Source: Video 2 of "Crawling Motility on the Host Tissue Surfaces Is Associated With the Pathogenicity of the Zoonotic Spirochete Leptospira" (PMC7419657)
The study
The authors add spirochete bacteria (pathogenic and non-pathogenic Leptospira strains) to cultured kidney cell layers from six mammalian species. They film the bacteria, sort them into swimming in the liquid, attached without migrating, or moving along the cell surface, and track individual bacteria to measure speed and mean square displacement.

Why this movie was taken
It is an example recording of a pathogenic strain, L. interrogans serovar Manilae, on a confluent layer of Vero cells (monkey kidney epithelial line). The bacteria constitutively express green fluorescent protein (GFP), shown here as bright signal in greyscale; no fluorescent label is described for the kidney cells. Bacteria were incubated with the cell layer for 1 h at 37 °C in the assay. Single panel, epi-fluorescence, 40× objective, CCD camera recording at 30 frames per second; the movie's playback speed relative to real time is not stated. About half of the file's frames are repeats. No clock or scale bar is visible in the frames supplied. The paper does not identify the compact bright spots.

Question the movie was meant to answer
How does an individual Leptospira cell behave on the kidney cell layer over time, and does its position or direction change?

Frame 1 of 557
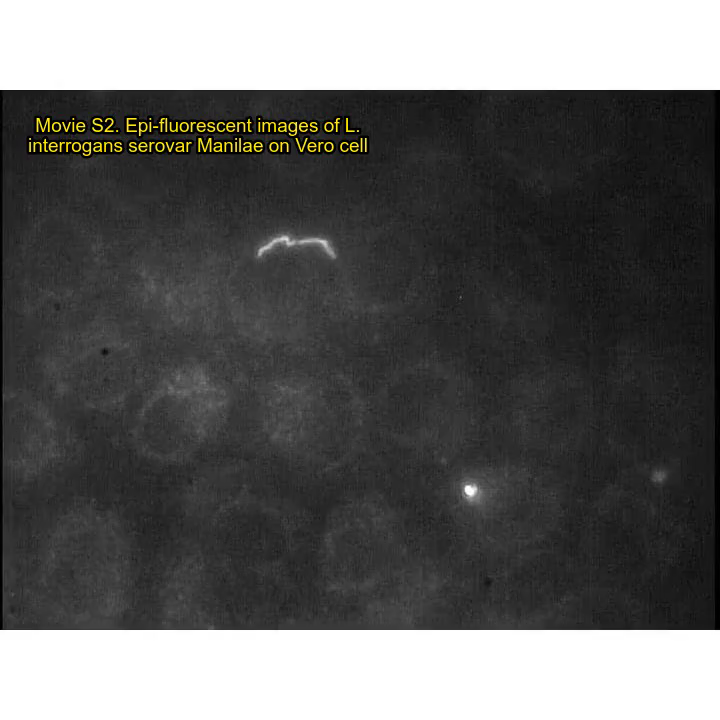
A single GFP-expressing *Leptospira interrogans* lies over the kidney layer, and the question is whether it stays put, crawls or swims off. Leptospires are thin helical spirochetes, typically 10 to 20 µm long. From other work, each end houses one short flagellum inside the periplasm; its motor rotates against the cell body, bending the ends into a spiral or hook and rolling the helical body. In liquid this drives swimming. On a surface, adhesive molecules of the outer membrane probably give the rolling body grip, so it crawls. For a pathogen, balancing grip and movement could help it explore an epithelium and reach places to cross it.

Here the bacterium's whole length is in focus, so it lies nearly flat, close to the plane of the Vero cells. It arches along the border of a faint rounded host outline, with both ends bent to the same side and a kink near mid-body. The kink may be flexing, though a dividing pair could look similar. The unlabelled Vero cells show only as dim haze, probably autofluorescence, some of it around darker, possibly nuclear, areas. The compact bright spots are unidentified. One frame cannot separate attachment from crawling or swimming; later positions and end shapes will.

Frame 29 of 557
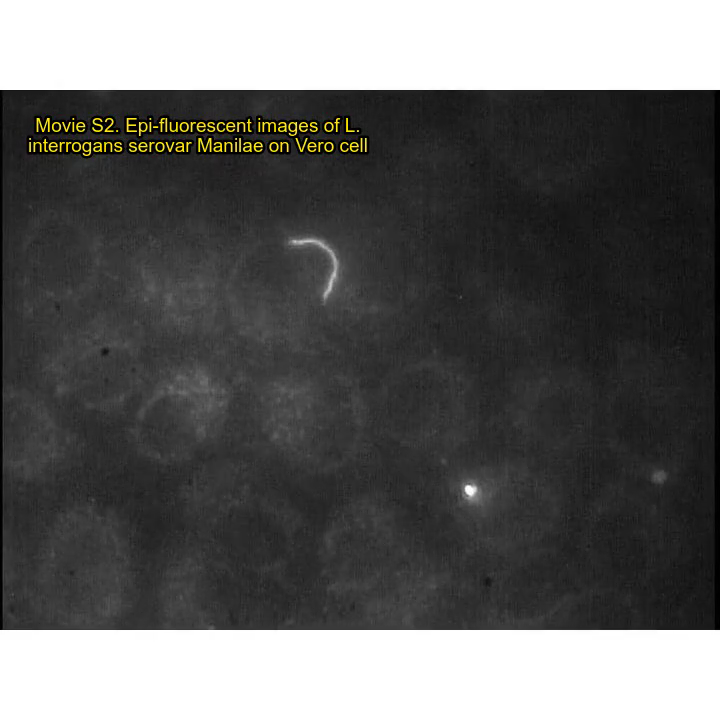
The bacterium is crawling, steadily and in one direction, around the rounded host outline. Its front end turns down the outline's side while the rest of the body follows almost the same curved track, advancing roughly half a body length without reversing. This train-like movement suggests contact along much of the body and argues against free swimming, which would let the cell cut across the curve.

The mid-body kink in my first note now looks like a feature of the track, not a division site: it stays at one place on the host layer while the body slides through it, and disappears once the tail end has passed. A ridge, crevice or sticky patch there probably bends each passing segment.

Underneath, the periplasmic flagella probably keep rolling the helical body while adhesins grip and release, turning rotation into forward travel. The contour of the Vero cell may be steering it, although the dim outline could be a cell edge or a nucleus below.

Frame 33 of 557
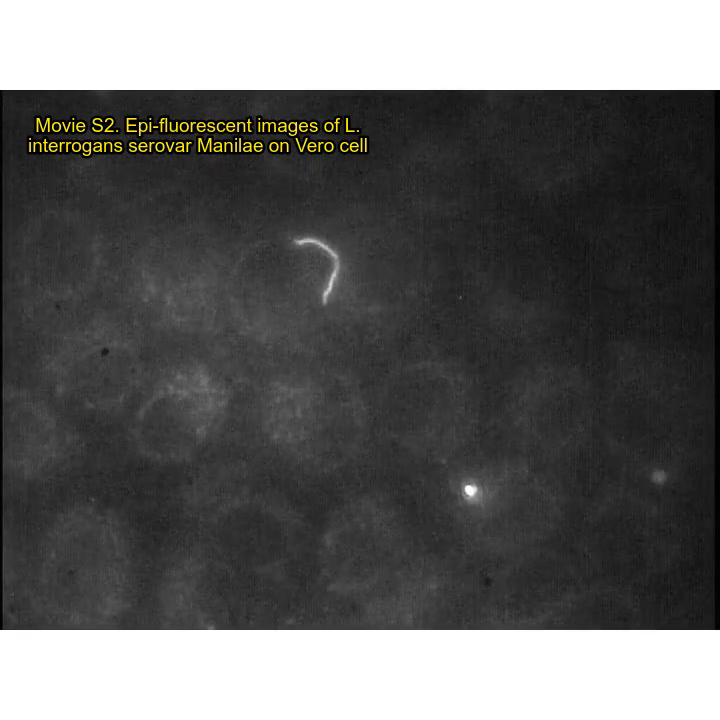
The bacterium is still creeping the same way around the host outline, but over these few frames its two ends do not advance equally. The trailing end moves forward slightly along the track while the leading end barely gains ground, and the smooth arch between them tightens into a sharper bend. The rear is probably pushing while the front is briefly held, by adhesion or an obstacle, so the flexible body buckles a little at the shoulder. A change in the trailing end's spiral or hook as its flagellum turns, or a slight tilt of that end out of focus, could also shorten the visible length.

Because this bend sharpens with so little travel, the body itself evidently flexes, so my fixed-track explanation for the earlier kink is less certain. The bacterium shows no reversal or detachment, and the interval is too short to call this a stall.

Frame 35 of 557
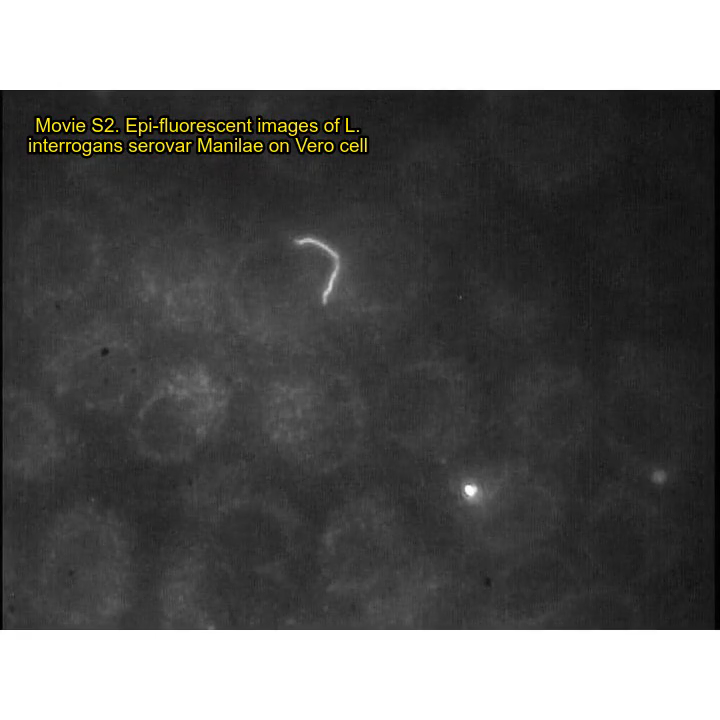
The bacterium makes no measurable progress along the host outline over these two frames: both ends hold their places and the bend at its shoulder persists. The segment behind the shoulder may be slightly straighter, making the corner look a little sharper, but the difference is close to frame-to-frame flicker. If real, it would fit the body flexing between two briefly held ends, though it does not show which end is gripping or pushing.

The lack of travel does not show that the flagellar motors have stopped. They could still be rolling the helix in place while adhesins hold it, and this image does not resolve the rotation. With about half the file's frames repeated, the interval may also contain very little new time, so I would not yet call this a switch from crawling to static attachment. The Vero cells show no response.

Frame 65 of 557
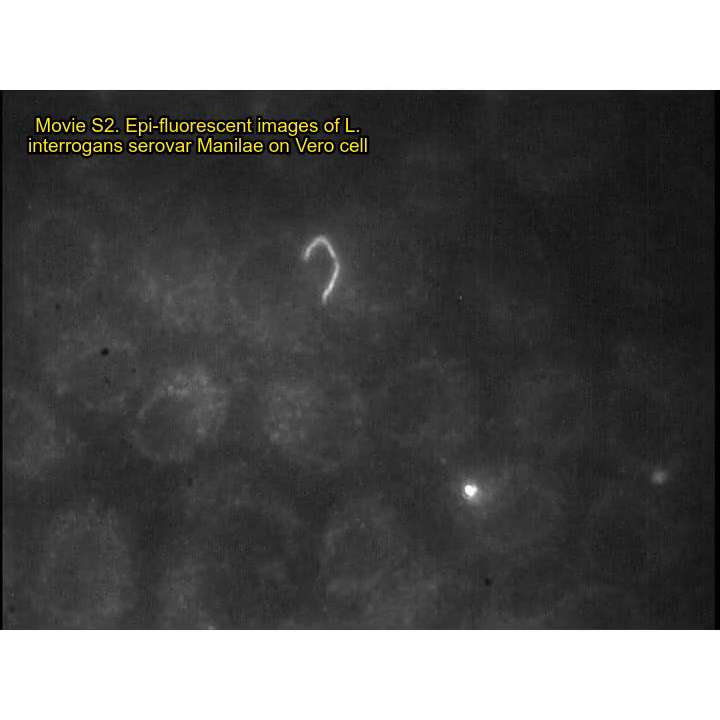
The bacterium first stays almost still a little longer, then pushes forward once more and reverses, so its former trailing end now leads. The old front gains only a small fraction of a body length and crumples into a compact knot while the rear is drawn up behind it by about a quarter of a body length. The rear tip then bends off the old track and begins to extend while the knot still sits in place; only after that does the knot open and the old front pull back slightly. The opposite end goes on extending and curls down toward the inside of the host outline. Because one end retreats while the other lengthens its path, the body has slid backward rather than merely swung one end.

This order suggests that the old rear starts the backward run, taking up body stored in the knot before the old front visibly moves. From other work, leptospires reverse swimming by switching the rotation at their two ends, which swaps the end shapes (PMC8837006). The knot probably reflects a coiled or hooked end, or a front jammed against an obstacle; whether it triggered the reversal is a guess. The pause in my last note was therefore not lasting static attachment. The new leader also leaves the original track, so the host contour does not strictly steer the bacterium, and a freed end can probe a new direction while the rest stays near the surface.

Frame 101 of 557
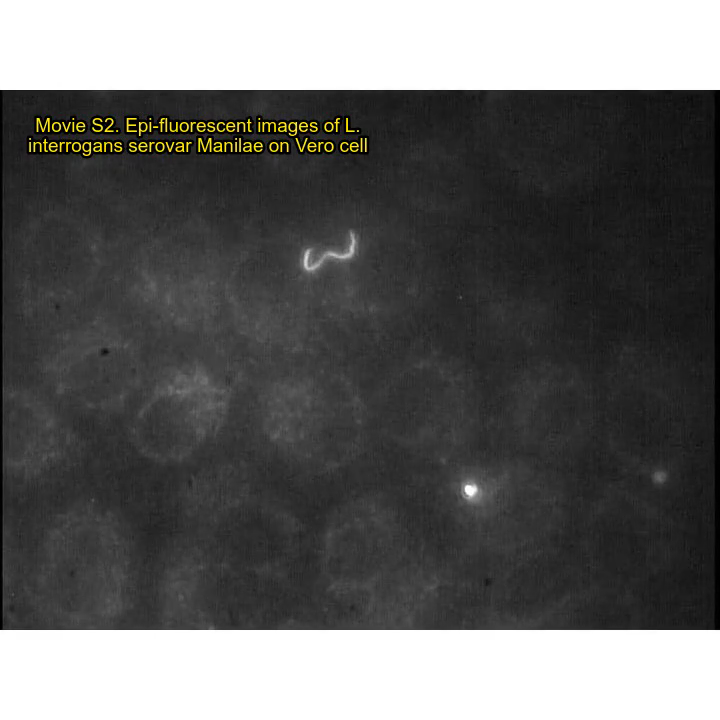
The reversed bacterium keeps its new leading end in front and crawls through a tight loop, confirming sustained travel rather than a brief backward slip. The leader curls inward, runs back toward its own retreating tail, meets it so that the body briefly closes into a ring, then passes beyond it and turns outward again. The rear follows around much the same curve, leaving only a short hooked tail at the first bend.

Bends that stay nearly in place while the body slides through them support close surface contact, probably with adhesins gripping and releasing as the helix rolls. The leader probably sets the route through its bent end and local grip, while the flexible body follows. Crossing its own tail does not visibly stop it, though these images cannot show which part passes above.

The bacterium travels roughly a body length with little net displacement, so looping as well as reversal can make it search locally and limit its mean square displacement.

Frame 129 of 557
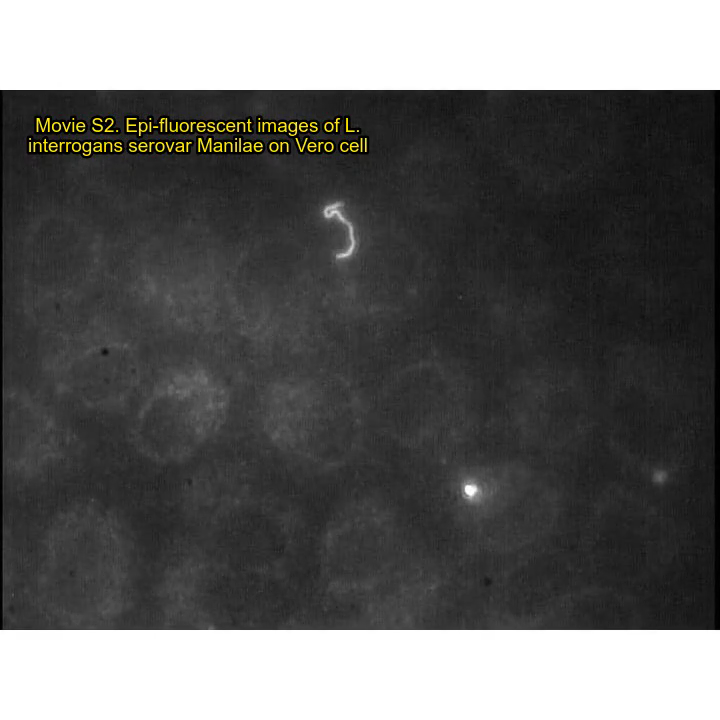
The bacterium keeps crawling with the same end in front, but the leader now winds into a loop much tighter than the previous one. It first extends and arcs smoothly, drawing out the hooked tail, then curls back on itself into a tiny ring, from which its tip appears to emerge across the body. Meanwhile the rear advances roughly half a body length, and the broad bend stays in place as the body slides through it, which again supports surface contact.

The rear keeps feeding body forward while the front gains little outward distance. The leader may be held or blocked and buckling under that push, or its own flagellar bending and local grip may be steering it around the curl; the frames do not separate these. The tail's changing tip angle probably reflects a freer, rolling end.

A similar knot preceded the earlier reversal, but here the bacterium has not reversed, so crumpling at the front does not immediately force a change of direction.

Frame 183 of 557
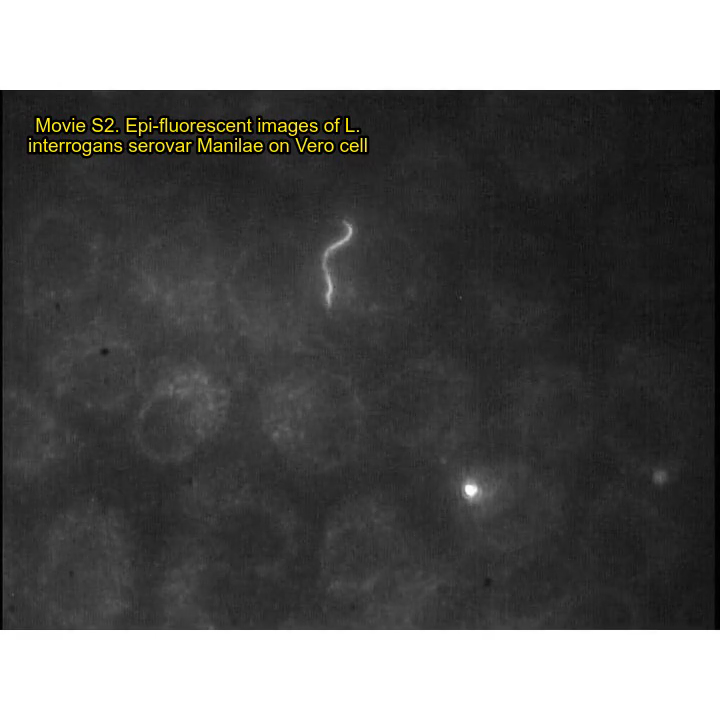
The bacterium frees its front from the tight loop, crawls on, then reverses a second time, so the end that led in the opening frames probably leads again. First the loop opens and the leader extends outward while the hooked tail is drawn up behind it. Then that leader retreats through its own bend as the opposite end pushes out over the rounded host outline. Both ends travel nearly a body length along the path, so this is backward sliding, not a pivot.

The loop was therefore not a lasting jam, and this reversal starts with the front extended, which weakens my idea that crumpling triggers it. Spontaneous switching of the two flagellar motors is a likely cause, though a contact cue is possible.

The body now threads through an S-shaped path whose bends stay nearly fixed on the host layer, again supporting distributed surface grip. Each reversal gives the bacterium another chance to choose a heading, so crawling explores nearby surface rather than following one route.

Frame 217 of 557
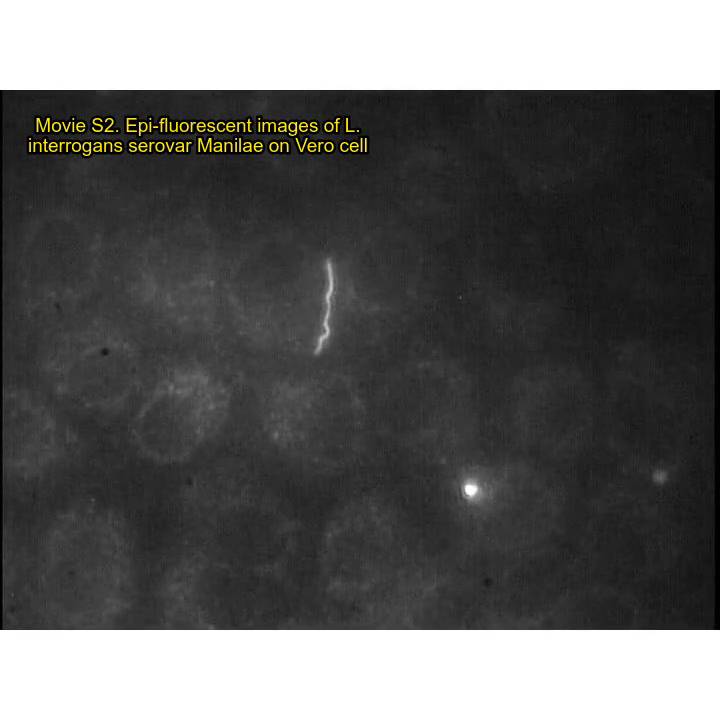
The bacterium briefly shuttles back and forth, then crawls steadily with one end in front, gaining about half a body length toward the two granular-looking Vero cells. It first slides a short way in that direction, slips back almost to where it began, and then goes forward again, pausing once on the way. These two quick changes of direction suggest that the flagellar motors can switch in close succession, although a short recoil against adhesive contacts could look similar.

During the slip back, the far end extends straight instead of re-forming its earlier hook, so a free end can choose a new heading. The sharp bend near the rear stays in place on the host layer as body slides through it, and vanishes once the tail has passed, supporting surface-guided crawling again.

The front half is now finely wavy. These waves largely hold their places on the host layer while the body advances through them, so they are probably part of the path, set by contacts or by each turn of the tip, rather than a wave carried along by the body.

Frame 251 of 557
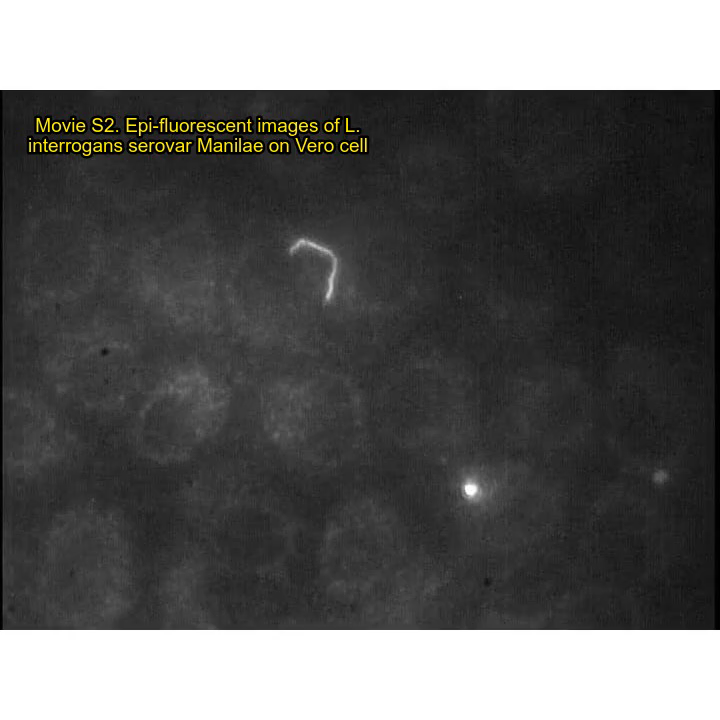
The bacterium reverses again almost at once. Its front first creeps further toward the granular-looking Vero cells and curls into a small hook. It then backs away, and the former tail leads steadily for about 0.8 of a body length.

The new leader turns over the rounded host outline, then bends again near its tip. The first corner stays almost fixed on the host layer while the straight rear is drawn through it, consistent with continued close surface contact. The contour may be guiding this turn, but a bent leading end could also choose it.

The strongest fine wave near the old front keeps its place on the host layer during the retreat and disappears only when that end has been drawn past it. The smoother rear therefore need not mean that the end changed shape; the body has mostly left the wavy stretch of path. The hook before reversal recalls the first reversal's knot; contact might favour switching, although another reversal began with an extended front. These frequent reversals keep the bacterium exploring the same small neighbourhood.

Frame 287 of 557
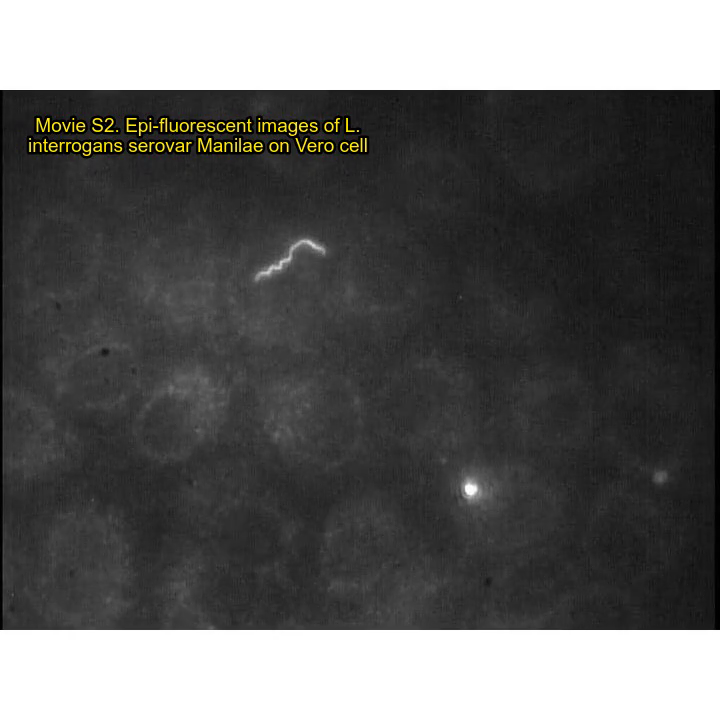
The bacterium does not reverse this time: the same end keeps leading and carries the body further over the rounded host outline, quickly at first and then more slowly. The bend at the crest stays almost fixed on the host layer while the rear is drawn up to it, again consistent with surface-guided crawling. The old corner behind the crest smooths into an arc, and the shortened tail first hooks and then swings outward, so the rear is probably less firmly held than the crest.

The leading half becomes finely wavy as it advances, but each wave stays where it formed on the host layer while the body slides through it and the tip adds new ones ahead. The tip therefore seems to lay down a wavy track that the body follows. The waves lie roughly a seventh of a body length apart, far coarser than the 0.7 µm helix of a body about 20 µm long known from other work (PMC8837006), so they are not that helix. A turning, bent tip that is gripped at each swing could produce them; a spiral end screwing forward without slip would also look stationary. Studies of crawling describe slip-free travel driven by body rotation, without direct thrust from the spiral end (PMC8837006), so the waves need not be pulling the cell.

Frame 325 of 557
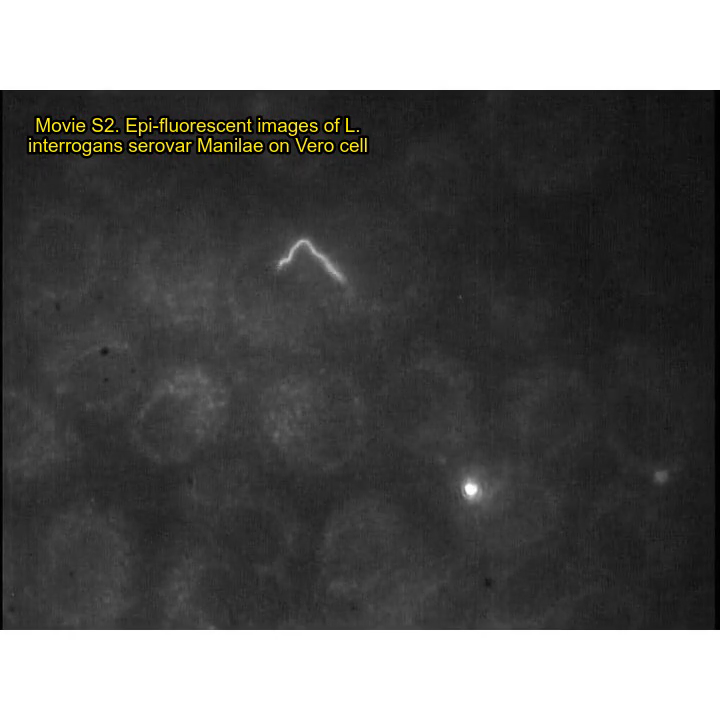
The bacterium reverses again after creeping a little further, so its former tail now leads back down the far side of the rounded host outline. It first draws that tail almost to the crest. The tail then slides back over the crest while the wavy front retreats, slowly at first and faster later, for about half a body length. The crest bend stays nearly fixed throughout, so this is sliding through a held or contoured spot rather than pivoting.

The fine waves keep the same places on the host layer through both the advance and the retreat, and each vanishes only when the old front is drawn past it. The body that has crossed the crest does not carry them along, and the new leading half stays comparatively smooth. This favours waves that belong to the path, held by contacts or surface relief, over a spiral shape fixed to one end.

The leading tip finally blurs, perhaps by dipping out of focus or gyrating rapidly. The reversal begins as the tail nears the crest, but whether contact there triggers it is a guess. The bacterium still retraces the same neighbourhood.

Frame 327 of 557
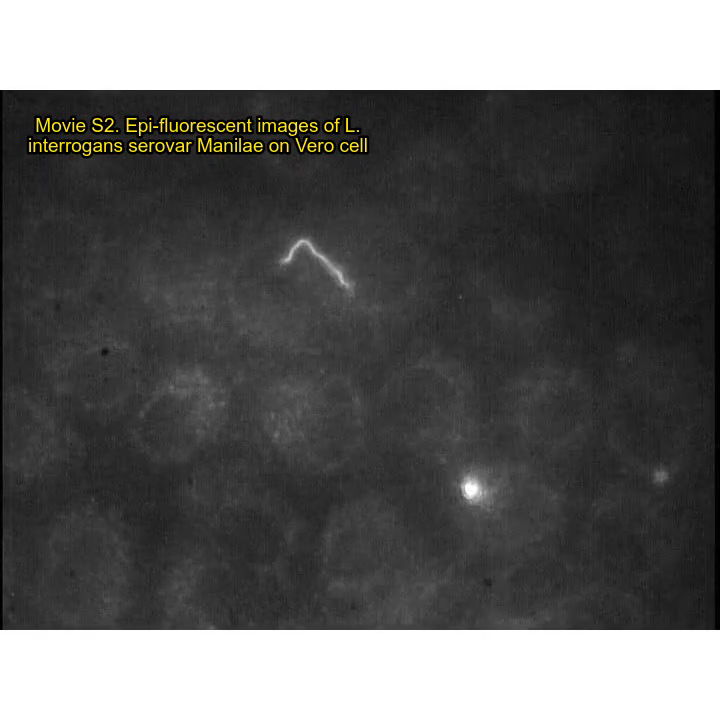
The bacterium keeps sliding in its new direction, with no further reversal. Its leader gains roughly a tenth of a body length down the far side of the rounded host outline, while its rear is drawn a shorter way toward the crest. The second frame repeats the first, so this is a single step and says nothing about a change of pace. The crest bend holds its place, so body is still passing through it.

The blurred leading tip now shows as a small kink, which could be the spiral or hook made by its turning periplasmic flagellum. However, the compact bright spot's halo spreads abruptly and the host texture changes at the same moment, suggesting a focus shift. Refocusing could therefore explain the clearer tip and its larger apparent gain, without real stretching, and it makes rapid gyration less necessary to explain the earlier blur.

The rear arm looks a little smoother, as expected if it is being drawn out of the wavy stretch of path, but this too could reflect focus.

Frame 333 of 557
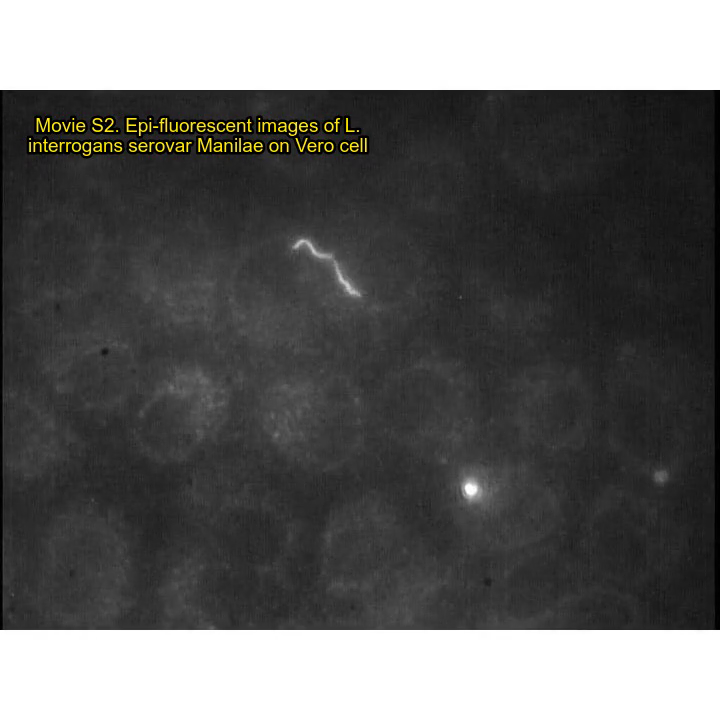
The bacterium keeps crawling down the far side of the rounded host outline without reversing, but its rear now closes up on its front. The tail is drawn in steadily until only a short hook remains behind the crest, while the leading tip gains about half as much along its path, partly by turning outward at the end. A new S-shaped bend deepens in the middle of the body and takes up much of the difference.

The rear is probably pushing against a front that adhesins or the surface briefly hold, so the flexible body buckles between them. Local gripping during rolling, or a tilt out of the focal plane, could also shorten the visible length. The crest bend stays put while this new one grows, so fixed contact sites and active flexing seem to shape the body together.

